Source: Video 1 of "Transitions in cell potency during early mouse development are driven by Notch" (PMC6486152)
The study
The authors use reporter and mutant mouse lines, inhibitors, mosaic embryos, single-embryo RNA-seq and embryonic stem cells to ask when the Notch pathway is active before implantation and what it does there, including how it relates to Hippo signalling.

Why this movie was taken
It is part of the live imaging used to follow Notch activity over time in single cells. One embryo of the CBF1-VENUS line, with no mutation or drug treatment mentioned, is cultured in KSOM medium and filmed from the compacted morula (about 16 cells) to the early blastocyst. Green is VENUS fluorescence, measured in nuclei and used as a readout of Notch transcriptional activity; there is no second marker. Single panel; confocal, 40x objective, z-sections 1.5 µm apart, one stack every 15 min, for up to 24 h. The frames are probably maximal projections, as in the matching figure. No clock or scale bar is visible, and many file frames are repeats (about 83 distinct).

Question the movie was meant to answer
How does the Notch reporter signal in individual cells behave over this period, and is it related to where the cells and their descendants lie?

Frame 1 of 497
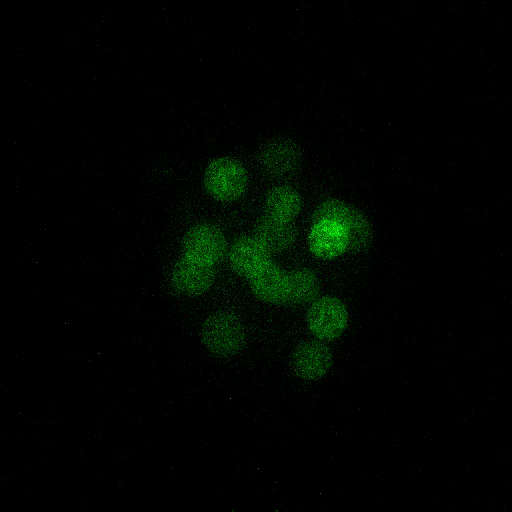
The embryo is a compacted mouse morula of blastomeres joined by E-cadherin contacts, on the verge of its first lineage choice. In such embryos, polarised outer cells usually keep Hippo signalling low, so YAP and TEAD switch on Cdx2 and favour trophectoderm, while enclosed cells activate Hippo and tend toward inner cell mass. Notch needs cell contact: a neighbour's ligand triggers cleavage of the receptor, and its freed intracellular domain enters the nucleus and joins CBF1 (RBPJ) to activate target genes. The VENUS reporter carries CBF1 binding sites and, in the published line, is fused to histone H2B, so its signal probably records accumulated Notch output and lags behind the pathway. Filming will ask whether cells differ in this output and whether that predicts where their descendants lie.

Notch transcription has already begun: about 15 nuclei carry VENUS, in keeping with the 16-cell stage, and their smooth, round outlines indicate interphase. Output is uneven, with one nucleus near the embryo's edge clearly brightest and several others faint, although depth and overlap in the projection could exaggerate this. Without a membrane marker, I cannot yet say which cells are inside, since central nuclei may lie on the near or far surface. No cavity is evident.

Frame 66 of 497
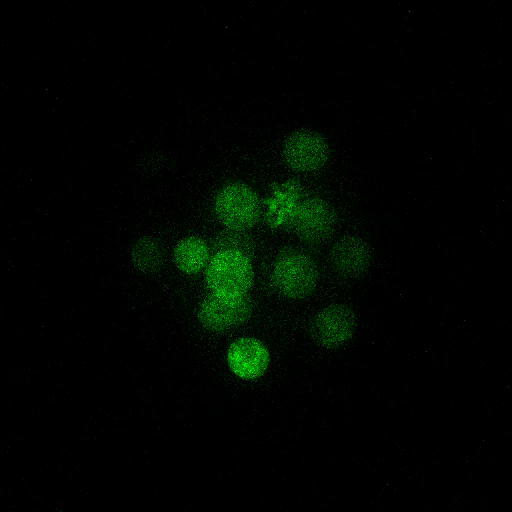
The first blastomere seen dividing has entered mitosis: in the upper part of the embryo, VENUS has gone from a smooth disc to a ragged, clumped mass, as expected when chromosomes condense and the nuclear envelope breaks down around prometaphase. VENUS stays on the chromosomes rather than filling the cytoplasm, which supports the H2B fusion. Both daughters should therefore inherit reporter, so early daughter signal will partly record the mother's Notch activity. The other nuclei remain round and the visible count does not clearly rise, so the cells are dividing out of step, probably at the start of the 16-to-32-cell round.

The nuclei held their arrangement for about 1.5 hours, then shifted together, more like the whole embryo turning than individual cells migrating. Followed step by step, the initially brightest nucleus is probably not the bright peripheral one now. It seems to stay on its own flank and, within about an hour of the turn, fade about fourfold to become one of the dimmest. Meanwhile a rather dim nucleus at the opposite margin becomes about twice as bright and is now the brightest. Stable H2B-bound VENUS should not vanish that fast from an undivided nucleus, and the changes run in opposite directions on the two sides. Turning toward or away from the objective therefore explains them better than Notch switching, and brightness ranking across such a turn says little about Notch output.

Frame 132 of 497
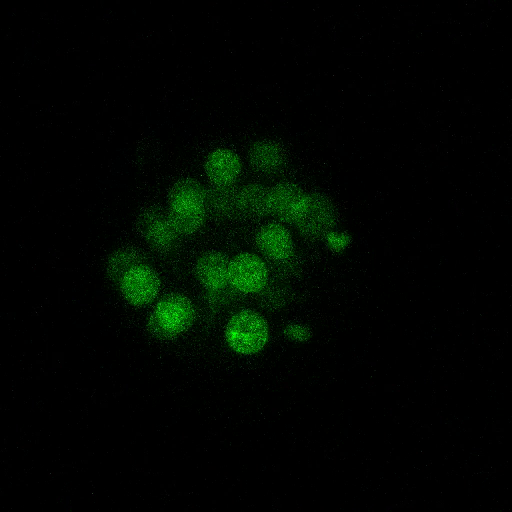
The blastomeres are now working through the 16-to-32-cell round one or a few at a time. Over about 2.5 to 3 hours, the first mitotic cell split into two compact, well-separated chromosome masses. The bright central cell then condensed its chromatin and divided, followed by several others. At least 20 nuclei are now discernible, and the two small, dense masses along one flank are probably daughters of a cell that was in mitosis there shortly before.

The sharpest VENUS flashes mark packed late-mitotic chromatin and fade as daughter nuclei round up and swell, so they need not mean bursts of Notch transcription. Both masses from the central cell carried strong signal, supporting the expected reporter inheritance; newborn nuclei therefore still report their mother's Notch history.

The bright peripheral nucleus apparently stayed undivided, so its high VENUS is not a product of mitotic compaction. Ongoing Notch output or slow reporter loss could maintain it. Overlap and embryo movement prevent secure inside or outside assignments, and no cavity is evident.

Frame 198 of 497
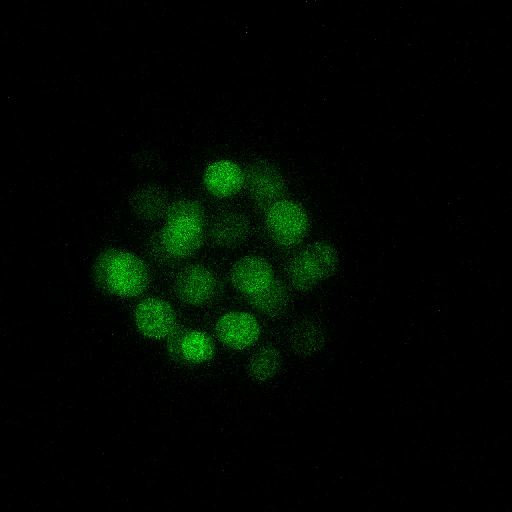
The bright peripheral blastomere has now divided, one of the later cells to do so in this staggered round. Its nucleus stayed round for most of the interval, then its chromatin broke into the separate clumps of prometaphase. About half an hour later two small chromatin masses lay apart where it had been. One looks bright and the other faint. H2B-bound VENUS should be shared almost equally, yet even as compact masses they differ about twofold after allowing for the dim nucleus overlapping the bright one. Overlap therefore explains little of the contrast; a difference in depth is the simplest reading, and daughters this young need not differ in Notch activity.

The two small dense masses seen earlier have relaxed into larger, dimmer nuclei, as expected when chromatin decondenses after mitosis. On the flank nearest one of them, a clumped signal resolved into two nuclei, possibly another division. I count roughly 22 nuclei, so some cells are probably still to divide.

The uppermost interphase nucleus brightens by about a third without dividing, with its largest jump in a single 15-minute step. So abrupt a change fits a small turn or passing overlap better than new reporter alone. VENUS remains uneven among interphase nuclei, but apparent brightness can clearly shift without mitosis. No nucleus-free region yet suggests a cavity.

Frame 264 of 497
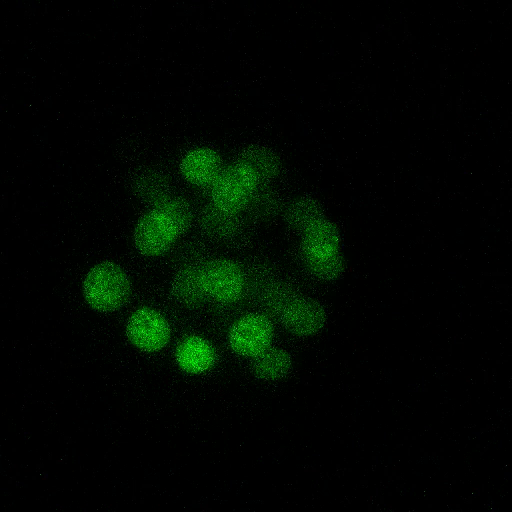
The blastomeres have mostly left the division round and settled into interphase: over roughly 2.75 hours I see no clear mitosis, and the recently born nuclei along the lower edge have rounded up and enlarged a little.

The embryo turned slightly, and the nuclei also spread apart. Late in the interval a nucleus-poor gap opened between the central pair and the nuclei on one flank, which now line the margin. This could be the first sign of a cavity: in embryos at this stage, outer cells seal their junctions and pump sodium inward, so water follows. Without a membrane or fluid marker, turning and cell rearrangement remain alternatives.

VENUS stays uneven among interphase nuclei. The brighter probable daughter of the peripheral blastomere is still bright now that its overlapping neighbour has moved clear, and nearly three times as bright as its likely sister. Depth still could explain this, as could diverging Notch output. The uppermost nucleus, among the brightest for most of the interval, loses about a third of its signal in the last hour without dividing, while the embryo turns. Its reversible brightness argues for depth rather than Notch switching. The brightest nuclei include several at the margin, but an edge position suggests outer cells without proving later trophectoderm fate.

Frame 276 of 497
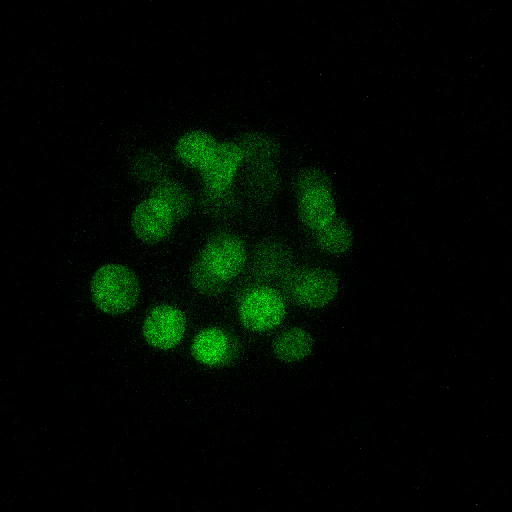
The blastomeres stay in interphase over this half hour, with round, smooth nuclei and no condensed chromatin, while the embryo turns as a body. Nuclei along the lower edge and one flank travel together around the centre, and the central pair keeps its distance from the opposite margin. That favours whole-embryo turning over individual cell migration. The first nucleus-poor gap, beside that flank, narrows slightly as its nuclei swing along, so it was probably a chance space or small pocket opened by the turn. A second gap opens on the opposite side of the central pair, its clear radius growing by about half to roughly that of a nucleus, and the embryo's projected area rises about 5%. This second gap is the better candidate for a growing cavity, though turning can also separate nuclei in projection.

The turn also separates nuclei that overlapped. A dim nucleus at the lower edge is now clear of its brighter neighbour, while another faint one begins to show beside the brightest small nucleus; it was probably hidden behind it rather than newly born. The neighbour that moved inward looks slightly brighter, but the accompanying change in depth could explain this as readily as rising Notch output. The broad ranking of VENUS among nuclei is otherwise kept, as expected if the reporter is stable and histone-bound.

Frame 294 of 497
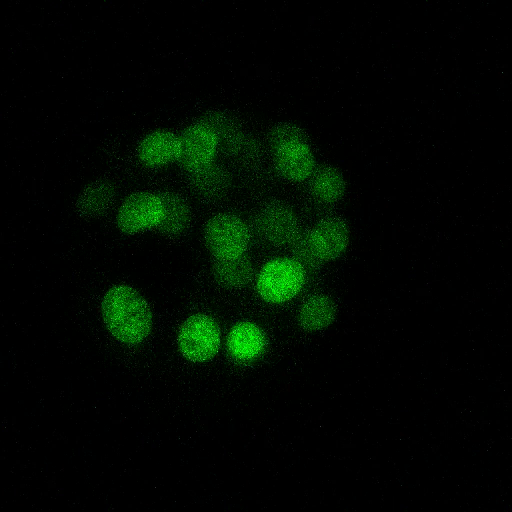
The embryo is probably beginning to cavitate. Over about 45 minutes it keeps turning as a body, but rigid rotation should preserve spacing, and the nucleus-poor gap beside the central pair has widened. The marginal nuclei either side of it have moved apart, and one has gone from nearly round to oval. The nuclear cluster also spreads slightly. Rotation in depth could stretch these projected distances, but fluid collecting between cells and stretching the outer cells over it fits better than it did half an hour ago. If so, cells bordering the gap would be outer cells, likely future trophectoderm, but fluid is not seen directly.

No cell divides; nuclear edges stay smooth, and the faint nucleus beside the brightest small one largely slips behind it again. VENUS keeps its ranking: the bright nucleus near the centre and two along the lower margin stay strong, while a nearby marginal nucleus stays dim. High reporter therefore does not yet track simply with an edge position, and persistent H2B-bound VENUS may mask recent changes in Notch activity.

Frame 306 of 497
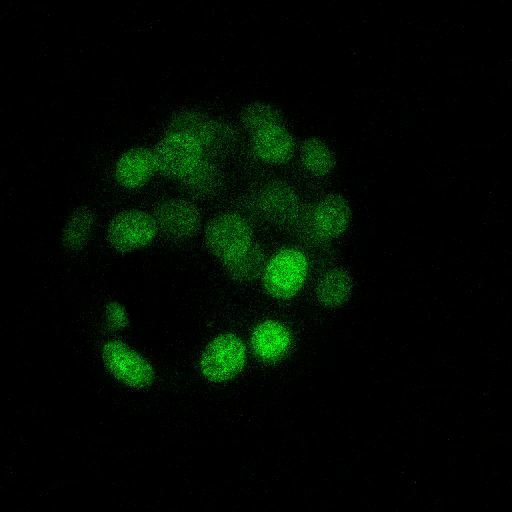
The embryo is very probably inflating a blastocoel. Over about half an hour it keeps turning as a body, but the nucleus-poor gap widens clearly: nuclei on either side move apart and the lower margin shifts outward, while the brightest cell near the centre and its two neighbours on the far side roughly keep their spacing. Such local expansion fits fluid entering one region better than rotation. The lower flank nucleus is now narrow, with its long axis along the margin, as expected if its cell is stretching into thin, trophectoderm-like epithelium.

A small nucleus has also come clear beside it. No condensed chromosomes preceded this, so the two probably overlapped; part of the earlier oval shape may have been that overlap rather than stretch. A missed division or nuclear fragment remains possible.

Several cavity-bordering nuclei carry strong VENUS while the central pair is dimmer, hinting at more Notch output outside. Dim marginal nuclei and depth keep this tentative.

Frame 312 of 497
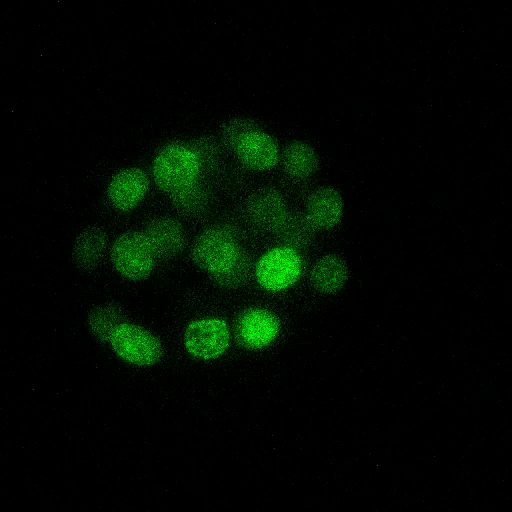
The blastocoel has probably partly collapsed. Within one time step, about 15 minutes, nuclei on opposite sides of the gap move back toward each other, reducing their separation by roughly a third, and the embryo's outline shrinks. Inward movement from both sides fits fluid loss better than turning alone. Early mouse blastocysts commonly collapse quickly and refill slowly, as fluid leaks through immature junctions or the outer cells contract. The lower flank nucleus becomes broader as the gap shrinks, as expected if its cell is less stretched.

One lower-margin cell is probably entering prophase: VENUS, smooth before, now forms a coarse network with a bright rim and dark spaces, consistent with condensing chromatin. Mitotic rounding can loosen epithelial junctions, but a link to the collapse is a guess.

The small nucleus is replaced by a fuller, dimmer one, so it was probably a nucleus seen edge-on rather than a fragment. The broad VENUS ranking holds, so the collapse brings no evident change in Notch output.

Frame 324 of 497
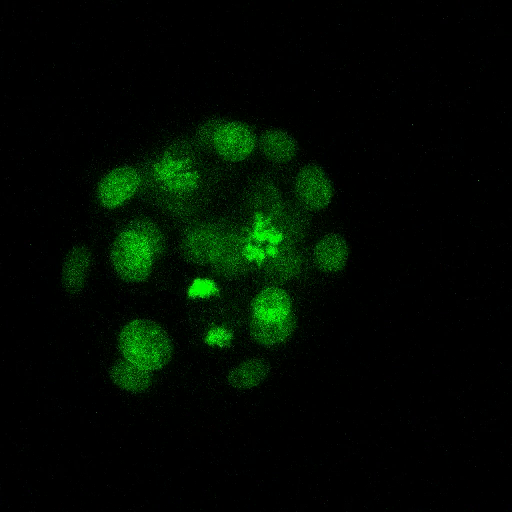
The embryo has begun a new wave of divisions, probably the 32-to-64-cell round. About 10 to 11 hours after the first mitosis of the last round fits a cell cycle at this stage. The suspected prophase is confirmed: within half an hour that lower-margin cell has gone through prometaphase to two compact, well-separated chromosome masses, in late anaphase or telophase. The brightest cell near the centre has passed through prophase into prometaphase. A third cell in the upper region has condensed chromosomes, now split by a dark cleft that could mean early anaphase or a tilted plate.

The new sister masses lie roughly along the embryo's radius, so one daughter may be placed deeper. The deeper mass is brighter, but packing and depth explain that more readily than unequal H2B inheritance or new Notch output.

Nuclei at the lower edge now lie farther out, and one flank nucleus is narrower, suggesting the cavity is refilling. Faint nuclei turning into view also enlarge the outline, so this is tentative.

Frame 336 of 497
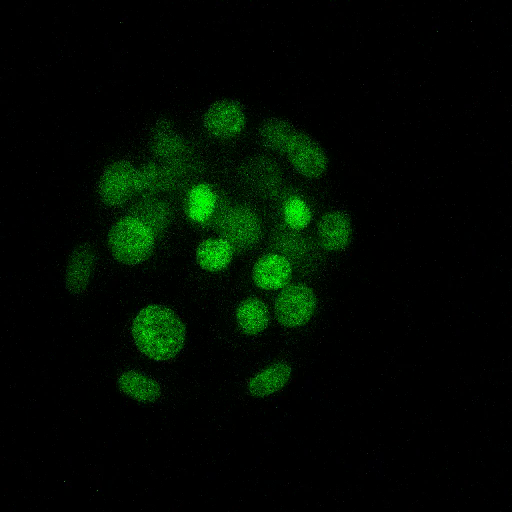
Three blastomeres have now finished chromosome segregation within half an hour, so this division wave starts more closely in step than most of the last round. The bright central cell passed from prometaphase to two well-separated masses, both still compact and strongly VENUS-positive. The upper cell's cleft was indeed early anaphase: it opened into two sets that soon became faint. The lower-margin pair has already rounded into small interphase nuclei, and their brightness gap has narrowed, supporting packing and depth over unequal inheritance. VENUS in all these newborns still mainly reports their mothers' Notch output.

A large nucleus beside the presumed cavity has turned patchy, with dark spaces, so it may be entering prophase; only condensation would confirm this.

The blastocoel is probably refilling. The top and lower margins have moved outward, and two lower-margin nuclei are now clear ovals lying along the embryo's surface, as expected if their cells are stretching. The embryo also turns, separating overlapping nuclei, so part of this spreading may be a projection effect.

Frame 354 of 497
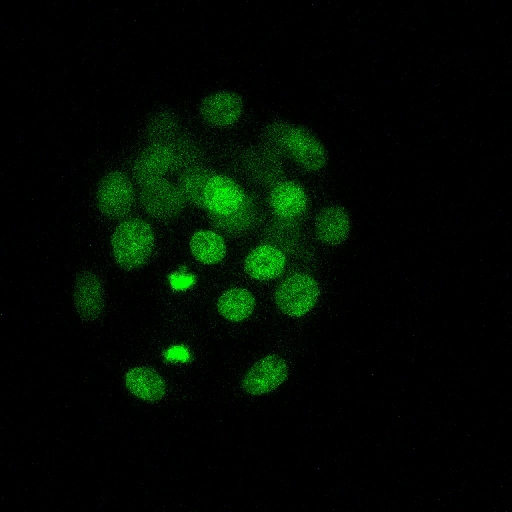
The large cell beside the presumed cavity was indeed in prophase. In about 45 minutes its chromatin condenses into a coarse network, then becomes the ragged cluster of prometaphase, and finally separates into two compact masses in late anaphase or telophase. Their intense, similar VENUS signal reflects packed H2B-bound reporter shared between daughters, not a burst of Notch transcription. The daughters part largely within the image plane, one toward the central nuclei and one toward the lower margin. If the mother is a cavity-covering outer cell seen face-on, as its broad nucleus suggests, this would keep both daughters in the trophectoderm layer, but depth is unknown.

The central cell's daughters decondensed within the first 15 minutes into rounder, larger nuclei. They stay among the brighter ones, so inherited reporter persists, although one overlaps dim neighbours.

In the last step, lower-margin and flank nuclei broaden and shift slightly inward. The cavity wall may have relaxed through a small fluid loss, but turning could also explain so modest a change.

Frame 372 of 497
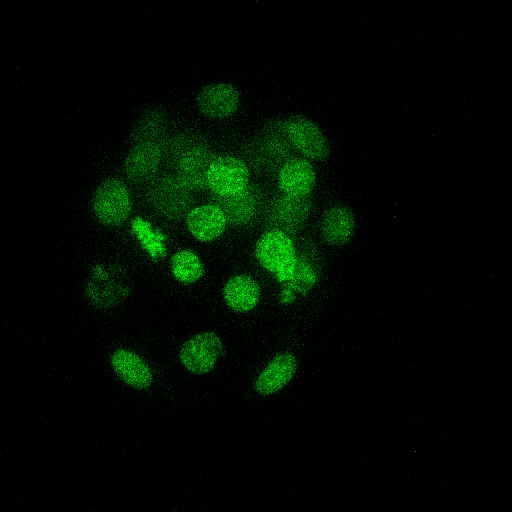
The division wave spreads to more flank cells as the new daughters enter interphase. Beside the central nuclei, a large flank nucleus stayed round for about 15 minutes, became the ragged cluster of prometaphase, then a narrow, bright bar: a metaphase plate seen edge-on. On the opposite flank, another large nucleus broke into separate clumps in the last step, so that cell has probably reached prometaphase. A dim marginal nucleus turned patchy and irregular at the same time; it may be following, but overlap could look similar.

The cavity-side sisters no longer match. The one toward the lower margin decondensed quickly into a larger, dimmer nucleus, while the inward one stayed small and bright. Equal H2B-VENUS spread through a larger or flatter nucleus could explain this, so it need not mean different Notch output.

The blastocoel probably expanded again, mostly in the last 15 minutes: the lower-margin nuclei moved apart and narrowed along the surface while central nuclei withdrew from them.

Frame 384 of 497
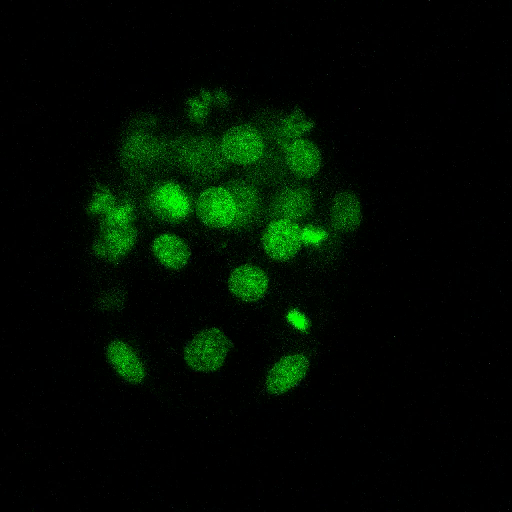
The division wave now reaches the embryo's margin, while both earlier flank mitoses separate their chromosomes within half an hour. On the flank with the metaphase plate, the sets part along the radius: one daughter enters beside the central nuclei, the other stays near the margin. This could place one cell inside, although depth is unknown. The inward daughter looks brighter, but it overlaps a dimmer nucleus, so unequal Notch output is not needed. On the opposite flank, prometaphase clumps became an edge-on plate, then two masses well apart along the surface, probably keeping both daughters outer.

In the last 15 minutes, three marginal nuclei, including the topmost, broke into ragged clumps typical of prometaphase. The dim, patchy nucleus shows no clear condensation, so overlap may explain its earlier texture.

The small, bright inward sister of the cavity-side pair has enlarged and dimmed, supporting spreading of stable H2B-VENUS rather than a Notch difference. The lower-margin nuclei moved modestly apart, consistent with continued blastocoel expansion.

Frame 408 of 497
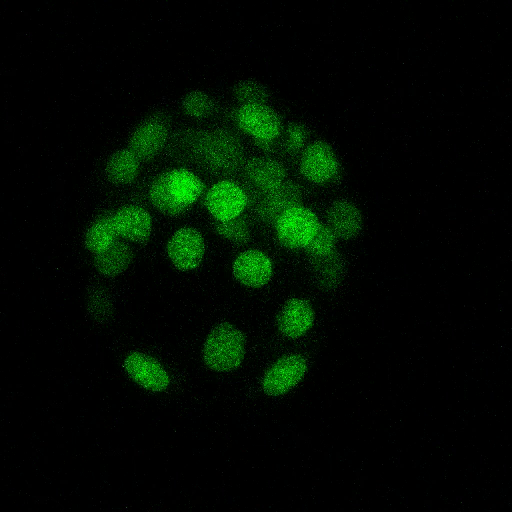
The embryo is finishing many of the mitoses it began. The flank marginal cell in prometaphase lined up its chromosomes and split them along the surface, and its daughters have rounded up at the edge, probably both outer. Two small nuclei now lie near the topmost cell's former clumps, possibly its daughters. Overlap hides the outcome of the third marginal mitosis.

A dim cell beneath the bright central nucleus also went from prometaphase clumps to two small masses, one either side of that nucleus, within about 30 minutes. Its masses were much fainter than the opposite flank's late-mitotic pair at similar compaction. Condensation therefore does not explain that difference; greater depth or less accumulated Notch reporter could.

That bright flank pair has decondensed and dimmed, again consistent with spreading of histone-bound VENUS. At least 27 nuclei are discernible, with hidden ones likely. The presumed blastocoel persists without clear further expansion, since the lower nuclei mainly shift together, as in turning.

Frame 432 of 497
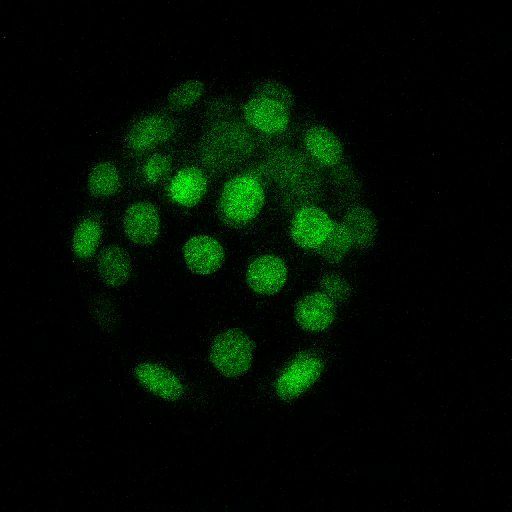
Most of the embryo's cells are back in interphase, but stragglers are still dividing. The dim cell overlapping a bright central nucleus lost its round outline, and a dense bar, probably an edge-on metaphase plate, appeared there. Within about half an hour a small nucleus came clear on the flank side. Its likely sister may overlap the bright nucleus, whose near edge is brighter, so this says nothing yet about unequal Notch output.

Near the lower margin, a faint wisp was followed 15 minutes later by a small compact VENUS-positive mass, which then merged in projection with a marginal nucleus. It could be mitotic chromatin or a fragment from a dying cell. That nucleus's later brightening is probably overlap.

The embryo widens steadily by about a tenth. Flank nuclei separate and one narrows along the margin, as expected if outer cells stretch, yet nuclei across the presumed blastocoel keep their spacing. Cavity growth is therefore modest at most, with turning still possible. Interphase VENUS differences broadly persist.

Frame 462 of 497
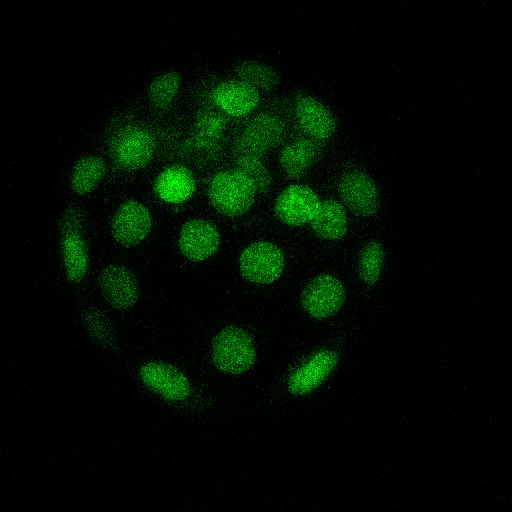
The embryo is probably still inflating its blastocoel while a few late, deep cells divide. Nuclei across the presumed cavity have moved farther apart, least along the axis toward the crowded nuclei and most between the two lower-margin nuclei, and nuclei on both flanks now lie narrow along the margin, as expected if outer cells stretch. The embryo also turns: one small flank nucleus moved quickly out to the edge, so turning may account for part of this spread.

Among the dim upper nuclei, one large cell stayed round for most of the interval, then became a ragged cluster of brighter clumps, so it has probably just reached prometaphase. A neighbouring dim signal turned clumpy, blurred and then compacted; this could be mitosis or deep nuclei separating in projection.

A faint nucleus has emerged above one central bright nucleus, which dims as it comes clear, so overlap had exaggerated its VENUS and no drop in Notch output is needed. The other bright nucleus, beside which a small newborn appeared earlier, goes the opposite way: it becomes two-lobed, then a single disc as bright as any in the embryo, as if the suspected hidden sister now lies directly over or under it. Most exposed nuclei otherwise keep their ranking, consistent with stable reporter.

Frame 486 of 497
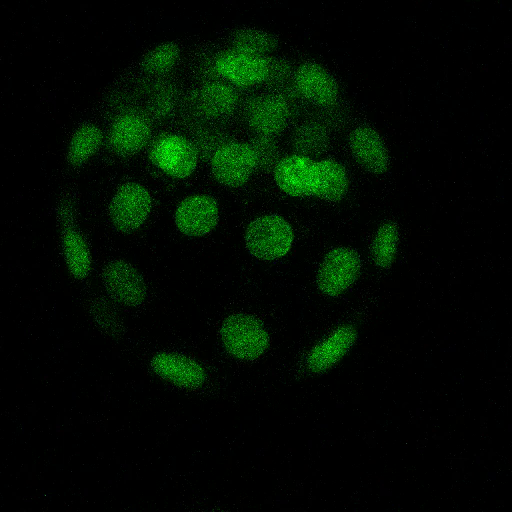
The last deep mitosis completes, and the embryo keeps inflating its probable blastocoel. Over about 45 minutes, the dim upper cell's condensed chromosomes change from an uneven column to a loose cluster, then split into two compact masses lying side by side. Within 15 more minutes both swell into dim, rounded nuclei. One mass looked fainter even when compact; greater depth explains this more simply than unequal H2B-VENUS inheritance. A neighbouring compact signal also broadens and fades without condensing again, so it was perhaps a newborn nucleus, though sinking in depth would look similar.

Nuclei across the cavity move about a tenth farther apart, with the fastest spread at the end, while those facing it broaden slightly. Fluid accumulation flattening outer cells fits this better than turning alone.

The crowded upper nuclei, possibly inner cell mass plus overlying trophectoderm, remain mostly dimmer than the cavity-lining ones. This supports more accumulated Notch reporter in trophectoderm-like cells, but bright upper nuclei and depth prevent a firm link. Patchy brightness in two central nuclei probably reflects overlap.

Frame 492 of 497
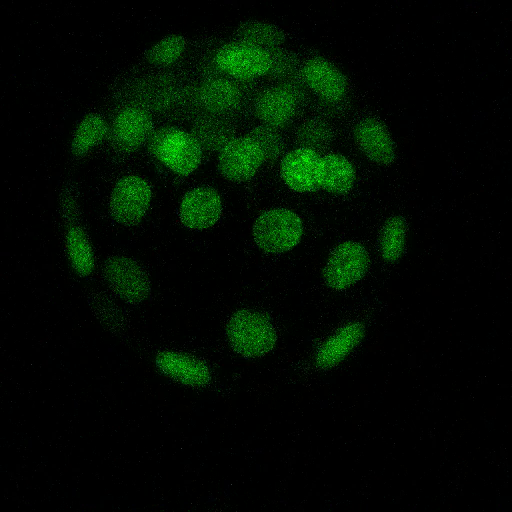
The embryo goes on inflating its probable blastocoel, only slightly in these 15 minutes, and its cells rest in interphase. Nuclei across the cavity move about 2-4% farther apart while the whole embryo drifts, and the flank and lower-margin nuclei stay narrow along the surface, as expected for cells stretched over fluid. So small a step would not show growth alone, but it continues the earlier trend. No chromatin condenses.

The bright pair at the cavity's edge separates a little, and their bright shared zone narrows, so overlap had added to it. One partner remains brighter and patchy, which more overlap or chromatin texture could explain.

VENUS keeps its ranking: most cavity-lining nuclei are stronger than the crowded upper ones. In other work, Notch cooperates with YAP/TEAD to activate Cdx2 in trophectoderm, which fits this bias. But dim lining cells, bright upper nuclei, depth and inherited H2B-bound reporter mean this movie supports a tendency, not a strict rule linking Notch output to position.

